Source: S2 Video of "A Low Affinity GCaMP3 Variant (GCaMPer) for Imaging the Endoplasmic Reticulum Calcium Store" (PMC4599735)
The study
The authors put a low-affinity version of the calcium sensor GCaMP3 (variant 10.19) into the lumen of the endoplasmic reticulum (ER), using a calreticulin signal peptide and a TAEKDEL retention sequence. They test this reporter, GCaMPer, in human neuroblastoma cells, rat primary cortical neurons and human stem cell-derived cardiomyocytes.

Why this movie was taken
It is part of the description of reporter expression in neurons. Live rat primary cortical neurons in culture were transduced with an AAV carrying GCaMPer (10.19) under the human synapsin 1 promoter, meant to restrict expression to neurons. They are viewed at high magnification. There is one greyscale panel: white is GCaMPer fluorescence, which depends on both how much reporter is present and ER calcium. No drug treatment is mentioned for this movie. There is no printed clock or scale bar; the frame interval is not given, and the paper does not say whether the frames are a time series or steps through focus.

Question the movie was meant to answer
How is the fluorescence of the ER-targeted reporter distributed within live neurons, and what detail can be seen at high magnification?

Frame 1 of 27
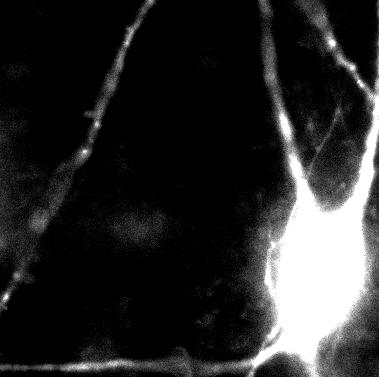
This cultured cortical neuron stores calcium in its endoplasmic reticulum (ER), which in resting neurons forms one continuous membrane network through soma and dendrites (PMC2668765) and on into the axon. SERCA pumps fill the lumen to hundreds of micromolar, and IP3 and ryanodine receptors release calcium when synaptic or metabotropic signals call for it. GCaMPer sits in that lumen, held by its retrieval sequence, and its low affinity keeps it responsive at such concentrations. With no drug mentioned, the movie asks how far the reporter-filled ER extends and how finely it can be resolved.

The neuron expresses strongly and probably holds calcium in its store, though brightness alone cannot say how full the store is. Its soma and the bases of its thick processes carry the most signal, as expected where ER is densest and the cell thickest, but they saturate the display, so a nuclear gap or perinuclear cisternae cannot be judged. GCaMPer continues far along the tapering, probably dendritic processes, unevenly, with bright spots that could be local ER accumulations, more reporter, higher calcium or simply better focus. A separate neurite bears short side protrusions, possibly spines or filopodia that ER has entered. A fine process runs alongside the soma; its owner is unclear.

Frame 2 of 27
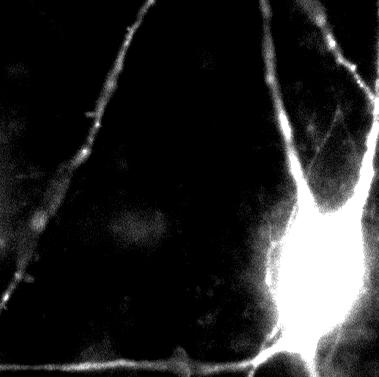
The neuron shows no sign of releasing or refilling its ER calcium store here. A release through IP3 or ryanodine receptors should dim GCaMPer along a stretch of connected ER, but the long dendrite instead narrows and brightens while its total signal hardly changes. The side protrusions of the separate neurite and the beads on the branching dendrite sharpen, while the fine process beside the soma loses intensity and a faint neurite emerges beneath the cell body. Neighbouring structures gaining and losing definition together, with nothing shifting sideways, fit a clear step in focal depth toward the dendrites better than ER remodelling or calcium flux. The saturated soma could hide a modest change.

If this is a new depth, the lower protrusion, with a dimmer stalk and brighter tip, looks a little more like a spine than before. About a fifth of hippocampal spines in slices contain ER at any one time (PMC7546627), but about half do in young dissociated cultures like this one (PMC4237958), so reporter in a protrusion here would not be unusual and its shape alone cannot prove a synapse.

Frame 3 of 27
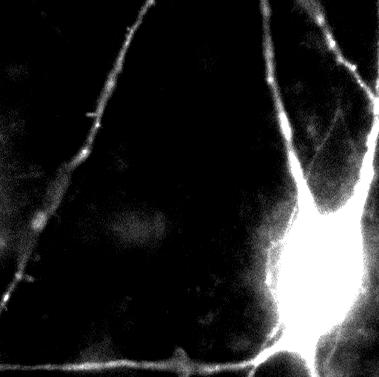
The neuron's ER store still shows no release or refilling: the proximal dendrites hold their GCaMPer signal, and no dimming runs along any connected stretch. A compact bead on the long dendrite rising from the soma tightens and both side protrusions on the separate neurite sharpen, while the thin neurite crossing between the two main dendrites fades. The structures keep their positions, so this again fits a small focus step better than growth, retraction or calcium flux.

The beads staying in place argues against moving carriers and suggests fixed local features of the dendrite. Because calcium and soluble protein can spread through a continuous ER lumen, a persistent, tight bright spot more probably marks extra ER volume, such as stacked or widened cisternae or a dendritic swelling, than a pocket of higher calcium, though one reporter intensity cannot prove it. The fading thin neurite could be an axon or fine branch lying at another depth; its parent cell remains unclear.

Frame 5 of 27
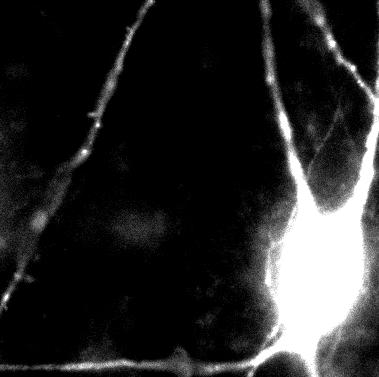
The neuron's ER still shows no calcium release. The soma and dendrite bases remain saturated, and the long dendrite loses peak signal as its outline widens, as blur would cause, while the outer part of the process leaving the soma's lower side gains a little. The bead on the long dendrite softens in place and the lower protrusion on the separate neurite weakens, while the upper protrusion holds and the fine process beside the soma becomes crisper. Opposite changes in neighbouring structures again fit a shift in focal depth, although slight movement of the lower protrusion cannot be ruled out if this is a time series.

The thin neurite between the two main dendrites can now be followed closer to the left dendrite's base, and a fainter limb seems to leave its upper end. Reporter there implies that ER reaches even this slender process, probably as only a few narrow tubules, which would explain its weak signal. It could be a fine branch or a crossing axon; meeting the dendrite in projection does not show that they are connected.

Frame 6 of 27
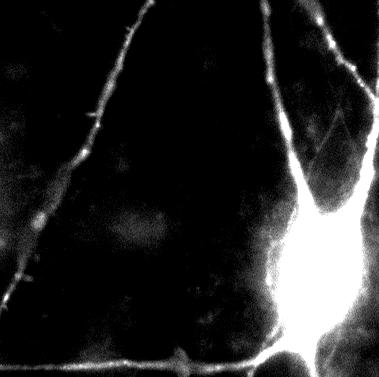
The neuron again keeps its ER store steady: GCaMPer does not dim along the proximal dendrites, and the beads hold their places while the long dendrite and its bead sharpen. At the same moment the crisp outline of the fine process beside the soma softens into patches, though its lower bright spot persists. Neuronal ER can fragment after strong NMDA-receptor stimulation or a large calcium load (PMC2668765), but that should also break up the dendritic signal, which stays continuous. Having sharpened one frame earlier as the dendrites blurred, this process is more probably leaving focus as the plane returns toward the dendrites.

The slender neurite between the main dendrites now shows its second limb a little more clearly, descending toward the right dendrite from a shared apex. ER therefore seems to extend into both limbs, which could be branches of one axon or dendrite, a sharp bend, or two crossing fibres. The lower protrusion on the separate neurite regains slight definition without moving, so its earlier weakening was probably not ER withdrawing from it.

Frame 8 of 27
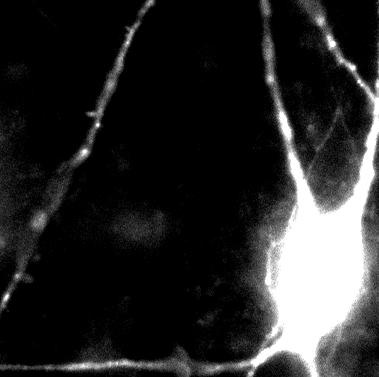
The neuron's ER in the fine process beside the soma is probably still intact. GCaMPer again traces a nearly unbroken line down to the persistent bright spot, after appearing patchy in the previous note, and the long dendrite and its bead blur as it does so. Neuronal ER can fragment and re-fuse (PMC2668765), but with no stimulus mentioned and the dendritic signal continuous throughout, a brief loss of focus is the simpler explanation.

This in-and-out behaviour corrects my earlier picture of successive focus steps: a one-way pass through depth should not blur a thin process and then restore it, so repeated focus jitter, probably in a time series, now seems more likely. The slender neurite between the main dendrites keeps its slightly sinuous course, its left limb reaching the dendrite's edge, with no clear movement.

The lower protrusion softens with its dendrite while the upper one stays distinct. No dimming spreads along connected ER beyond what the blur explains, so there is still no sign of store release outside the saturated soma.

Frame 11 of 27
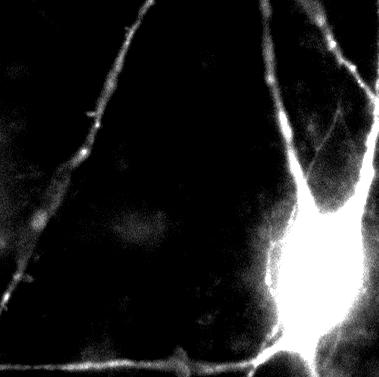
The neuron's ER store is probably at rest, with SERCA uptake balancing the steady calcium leak that ER membranes are known to have. GCaMPer in the long dendrite ends the interval about a tenth weaker, without clear blurring, but the unconnected separate neurite and the haze around the soma and elsewhere in the field weaken slightly too. A change shared by unconnected structures fits a flicker in illumination or depth better than release from this neuron's store, although a small, brief release in the dendrite is not excluded and one in the saturated soma would be missed.

The fine process beside the soma stays nearly continuous down to its bright spot across this interval, which further weakens the idea that its ER had fragmented. The slender neurite keeps its course, so it is not visibly moving, and its right limb is faint but still present. Both side protrusions on the separate neurite remain in place, with no clear growth or retraction.

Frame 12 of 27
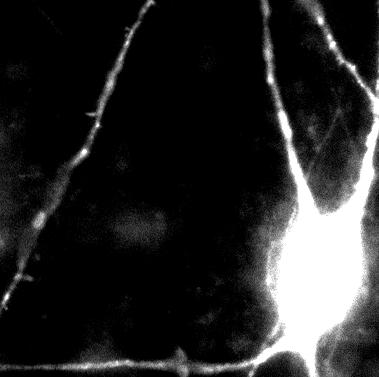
The neuron's ER shows no store release in this interval, and what changes is probably which layer of the culture is in focus. Both side protrusions on the separate neurite become crisper, the bead on the long dendrite tightens and that dendrite regains the signal it lost in the previous interval, while the slender crossing neurite and the fine process beside the soma fade together and the latter's bright spot softens. The same opposition appeared earlier, so these structures seem to fall into two groups at different depths. This supports back-and-forth focus shifts over ER fragmentation, and a calcium change would not be expected to divide unconnected neurites this way.

The two thin processes may therefore be fibres, possibly axons, passing above or below the dendrites. The slender neurite holds its path as it fades, so it is losing focus and not moving away. The lower protrusion again shows a dimmer stalk and wider tip, consistent with a spine containing some ER, though not proof of a synapse.

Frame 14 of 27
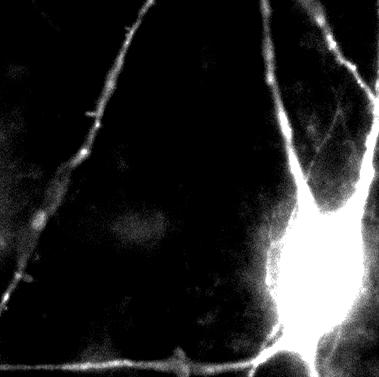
The neuron's ER store still shows no release, and GCaMPer returns to the fine process beside the soma without any matching rise along the dendrites. That process regains a crisp edge and its bright spot, with a faint thread continuing above it, while the bead on the long dendrite softens. This again fits the two thin processes lying at a different depth from the dendrites. The slender neurite's left limb gains a little definition along an unchanged path, so it gives no sign of movement.

The lower protrusion broadens into a rounded, blurred tip as its dendrite softens, and its stalk is hard to separate from the dendrite. A spine neck may hold only a thin ER tubule, or none at times, so its signal is easily lost with focus. The tip keeps its reporter, which argues against complete ER withdrawal, and the timing gives no reason to invoke actin-driven reshaping.

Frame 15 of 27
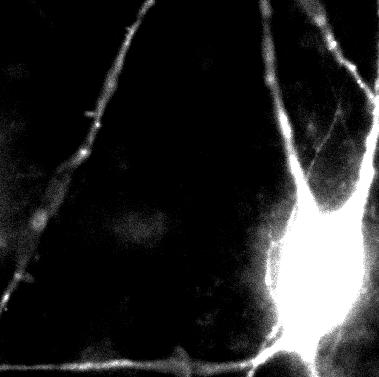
The neuron's ER shows no sign of calcium release. GCaMPer loses about a fifth of its peak along the long dendrite, but the dendrite's profile widens and its total signal falls by only a few percent, as blur would cause and emptying would not. Its bead blurs, as do the outermost bead of the branching dendrite and both side protrusions, while the branching dendrite's inner beads and the fine process beside the soma stay sharp. A further small shift in depth toward the thin fibres' layer explains all of these.

The lower protrusion spreads into a faint, blunt patch with no clear stalk or tip. It blurs together with its dendrite and keeps its total signal, so neither ER withdrawal nor actin-driven reshaping is needed.

The slender neurite's left limb sharpens and brightens with the fine process, which again places the two together in depth, while its right limb stays faint and little changed. Its ER-filled path persists, with no growth, retraction or sway evident.

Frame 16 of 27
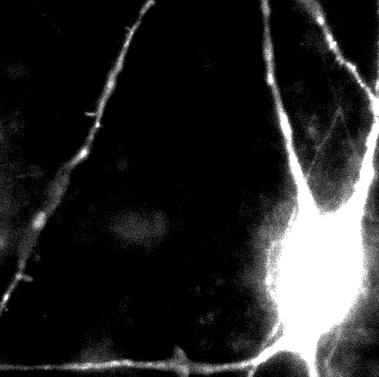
The neuron probably did not release ER calcium from the long dendrite in the previous frame. GCaMPer recovers there as the bead and dendrite edges sharpen, and both side protrusions on the separate neurite become crisper with it. SERCA refilling could restore the signal in one dendrite, but it would not sharpen edges or reach an unconnected neurite, so a return to the dendrites' depth explains this better. The fine process beside the soma blurs at the same moment, as before.

The slender neurite's left limb dims with the fine process while its right limb holds about the same faint signal. The two limbs probably slope through different depths, which revises my placing of this whole neurite in one layer with the fine process; whether they belong to one fibre is still unclear.

The lower protrusion is now a thin, continuous spike with little tip swelling, so a filopodium or thin spine fits as well as a mushroom-shaped spine.

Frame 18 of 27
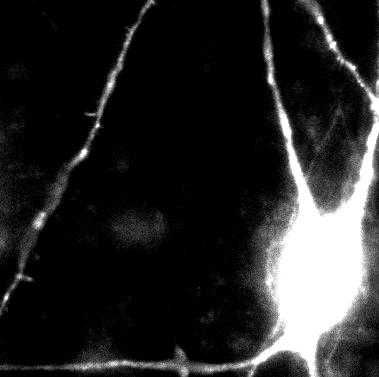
The neuron's ER store stays steady along its upper dendrites, whose GCaMPer signal and beads persist while the haze around the soma dims. The outer part of the process leaving the soma's lower side also loses about a seventh of its signal. A local release there would look like this, but that stretch has brightened and dimmed with the thin fibres before, and here the slender neurite and the fine process beside the soma fade with it as the dendrite edges sharpen. The haze is partly light from the saturated cell body, so a modest release or bleaching there could lower it, yet the saturated outline barely shrinks. A further small shift toward the dendrites' depth is more likely for all of these.

At this depth the branching dendrite resolves into a row of small beads up to its branch point, probably uneven ER volume along a continuous lumen. The upper protrusion stays a thin spike, while the lower one now resolves a dim neck and a clearly brighter tip, giving more weight to a spine containing ER. Both limbs of the slender neurite weaken together this time, so their separation in depth is less certain than I suggested.

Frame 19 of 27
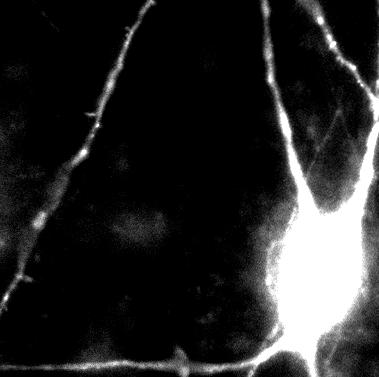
The neuron's ER remains filled and connected, with no sign of store release. GCaMPer returns to the fine process beside the soma and to both limbs of the slender neurite together, while the beads on the long and branching dendrites soften slightly. Refilling would not be expected to sharpen thin fibres and blur dendrites at once, so the plane has probably moved back toward the thin fibres' layer. The two limbs returning together makes it likelier that they lie close in depth and meet at the apex, although this does not prove a single fibre.

The fine process now curves in toward the soma at its upper end, and a thin bright edge continues from there toward the left dendrite's base. It may be a neurite running along the cell body's surface, perhaps an axon from this or another neuron, but the saturated soma hides any join. The lower protrusion looks blunter and its tip less bright as its neurite softens, so its outline follows focus, and neither shape alone settles whether it is a filopodium or a spine.

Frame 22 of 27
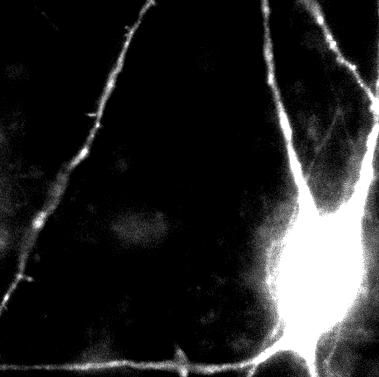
The neuron's ER store still shows no release: GCaMPer holds along the dendrites and their beads stay put, while the fine process beside the soma softens into patches and the slender neurite dims. The separate neurite's swelling and its lower protrusion sharpen as this happens, repeating the earlier opposition, so a shift back toward the dendrites' depth remains the simplest reading. The faint neurite beneath the soma is distinct too, so not every thin process lies at the other depth.

During this interval a very faint line continued upward from the slender neurite's apex. If real, it makes a branch point or crossing fibres likelier than the sharp bend I considered, and ER would reach this thread too, but it is near the noise.

The lower protrusion again shows a narrow, dim stalk and a small tip more than twice as bright. It looks most spine-like whenever its neurite is best focused, and its reporter persists throughout, suggesting that ER remains inside, though spine identity is still unproven.

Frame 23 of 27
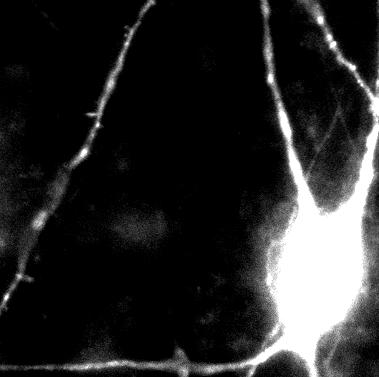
The neuron's ER store remains steady, with no GCaMPer dimming along the dendrites. The fine process beside the soma regains a firmer outer edge, and the slender neurite's two limbs become clearer together, meeting at the same apex. Their joint return again argues against ER withdrawing from either limb. The line above the apex is still too faint to decide between a branch and crossing fibres.

This time the beads on the long and branching dendrites stay crisp as the thin fibres return, so my division into two opposed depth layers was too strict. The layers probably overlap, with the plane now between them. The separate neurite's lower swelling and the faint neurite beneath the soma soften slightly, suggesting that processes slope through the culture.

Both side protrusions keep their reporter and their places. The lower one looks a little blunter, a change too small to call spine remodelling.

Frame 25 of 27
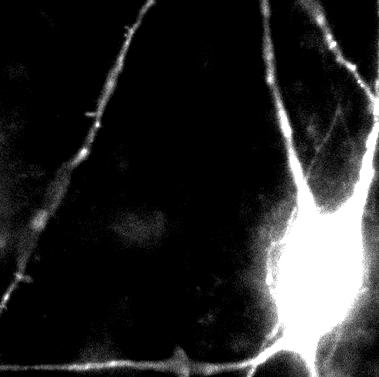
The neuron's ER store still shows no sign of release, and the ER in its thin neighbours persists. The fine process beside the soma loses its outline briefly, then returns with a clear edge and bright spot, though not as crisp as at its best earlier, again curving in toward the soma, with a bright edge leading on to the left dendrite's base. As it sharpens, the beads on the long dendrite and outer branching dendrite, the separate neurite's swellings and both protrusions soften, and the faint neurite beneath the soma blurs. Calcium refilling would not produce these opposite changes, so the plane has probably moved further toward the thin fibres' layer. The overlap I noted last time therefore seems only partial.

The slender neurite's left limb becomes a little more distinct along the same slightly sinuous course, while its right limb stays faint. Its fixed path argues against sway. Both protrusions keep their places and reporter, with no visible growth or retraction.

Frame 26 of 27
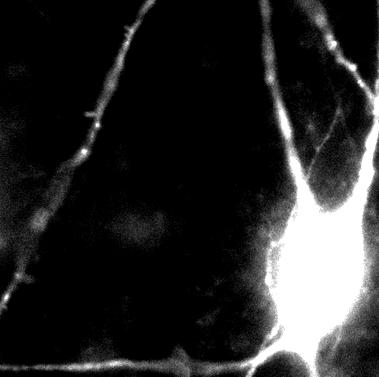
The neuron most probably still holds its ER calcium, although this dimming resembles release at first sight. GCaMPer loses about a quarter of its peak in the long dendrite and weakens in the outer branching dendrite and near part of the process leaving the soma's lower side, which probably share one ER lumen. But the long dendrite widens as it dims, so that its total signal falls by a tenth at most, and the lower process's far part does not dim at all. The separate neurite's broad swelling blurs too, while the slender neurite sharpens. A further small shift toward the thin fibres' layer explains this mix; only a slight release beneath it remains possible.

The slender neurite's left limb now resolves as a thin line with a slight kink and a small bright spot along it, perhaps a local ER enlargement or a varicosity. A faint thread again continues above the apex, giving more weight to a branch or crossing fibres over a simple bend. The fine process beside the soma sharpens too, and its upper end resolves into a bright node with a short arm toward the soma and a thin thread continuing upward. This suggests a branching or crossing fibre; the edge toward the left dendrite's base is less distinct, so continuity with it remains unproven.

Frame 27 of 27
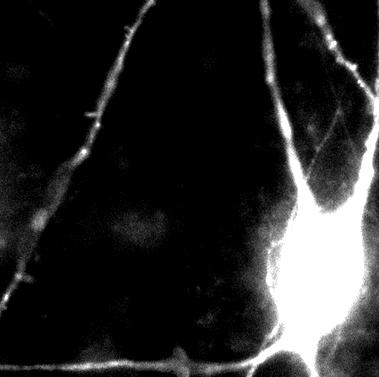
The neuron's ER store most probably did not release calcium in the previous frame. GCaMPer recovers along the long and branching dendrites as their beads and edges sharpen, and the unconnected separate neurite's swelling and protrusions firm up too. SERCA refilling could restore brightness but not definition in another neurite, so the plane has probably moved back toward the dendrites.

The slender neurite's left limb softens slightly while its right limb remains a faint thin line. Above the apex, two very faint threads seem to diverge, one roughly in line with each limb. If real, that X shape favours two fine fibres crossing, possibly axons, over the sharp bend or single branch I considered, though they remain near the noise in any one frame.

Beads and protrusions end the movie where they began, with no lasting growth, retraction or ER fragmentation. The long dendrite and the lower protrusion carry about a sixth more signal than in an early, similarly focused frame, so there is no sign of bleaching or net store loss in them; whether this reflects calcium or a slow change in depth is unknown. The movie therefore shows reporter-filled ER reaching fine processes and protrusions, but the saturated soma leaves its ER unresolved and any modest release there untested.

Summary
Neurons store calcium in an ER network that runs from the soma into their neurites. SERCA pumps fill it, and IP3 and ryanodine receptors release calcium from it. GCaMPer in this lumen reports how much ER is present together with its calcium. Throughout frames 1–27, the reporter fills the soma, the thick, probably dendritic processes, slender fibres and side protrusions, and beads keep their places without sideways drift. No dimming clearly spreads along connected ER. The dendrites sharpen in frames 6, 16 and 22, while the fine process beside the soma is crispest in frames 1, 15 and 26. Dimming in frames 15 and 26 took about a fifth to a quarter off the long dendrite's peak, but its profile widened, its total signal fell by a tenth at most, and both reversed in frames 16 and 27. A one-frame dip of about a tenth in frame 11 was partly shared by the unconnected neurite and the haze. In the paper's separate neuron movie, blocking SERCA roughly halved GCaMPer within several minutes, a change far larger than these. Repeated small focus shifts explain the pattern best. The store probably stayed filled and intact, but a small release in the dendrites, or a modest one in the saturated soma, could be missed, and the frame interval is unknown.

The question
The movie answers partly. GCaMPer is strongest in the soma and dendrite bases, where ER is probably densest and the cell thickest, and continues unevenly along distal dendrites. Fine detail includes dendritic beads (frames 6, 18, 22), side protrusions with reporter (6, 18, 22), and thin fibres beside the soma (1, 15, 26) and between the dendrites (1, 15, 26). The saturated soma hides the nuclear envelope and cisternae in every frame, and individual tubules are not resolved. Without an ER or cytosolic co-marker, the pattern fits ER targeting but cannot prove it. Intensity alone cannot separate reporter amount from calcium, and the movie does not test neuronal specificity.

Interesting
1. Beads stay fixed along the long and branching dendrites. They could be widened or stacked ER, or simply dendritic swellings. I am confident that they persist, but not of their cause. A cytosolic volume marker, followed by electron microscopy of the same dendrite, would separate these.

2. Both side protrusions on the separate neurite keep reporter throughout. The lower one's changing outline follows focus: it shows a dim neck and bright tip when its neurite is sharpest (frames 18, 22) and a blunt patch when it blurs (15, 26). ER may reside in them stably. About a fifth of spines in hippocampal slices hold ER at one time (PMC7546627), and about half do in dissociated hippocampal cultures (PMC4237958). I am confident of the reporter's presence, but spine identity is unproven. Membrane and PSD-95 markers, with timed z-stacks, would test identity and ER residence.

3. The slender fibres between the dendrites seem to form an X, with two threads diverging above their apex that persist when the frames of either half of the movie are averaged, and another fibre follows the soma and ends above in a node with two arms (frame 26). They may be axons with thin ER, some perhaps contacting this neuron. Crossing is likelier than a sharp bend, but branching is not excluded, and contact is a guess. Ankyrin-G would help trace axons from their initial segments, and synaptic markers with deconvolved stacks would test contact.

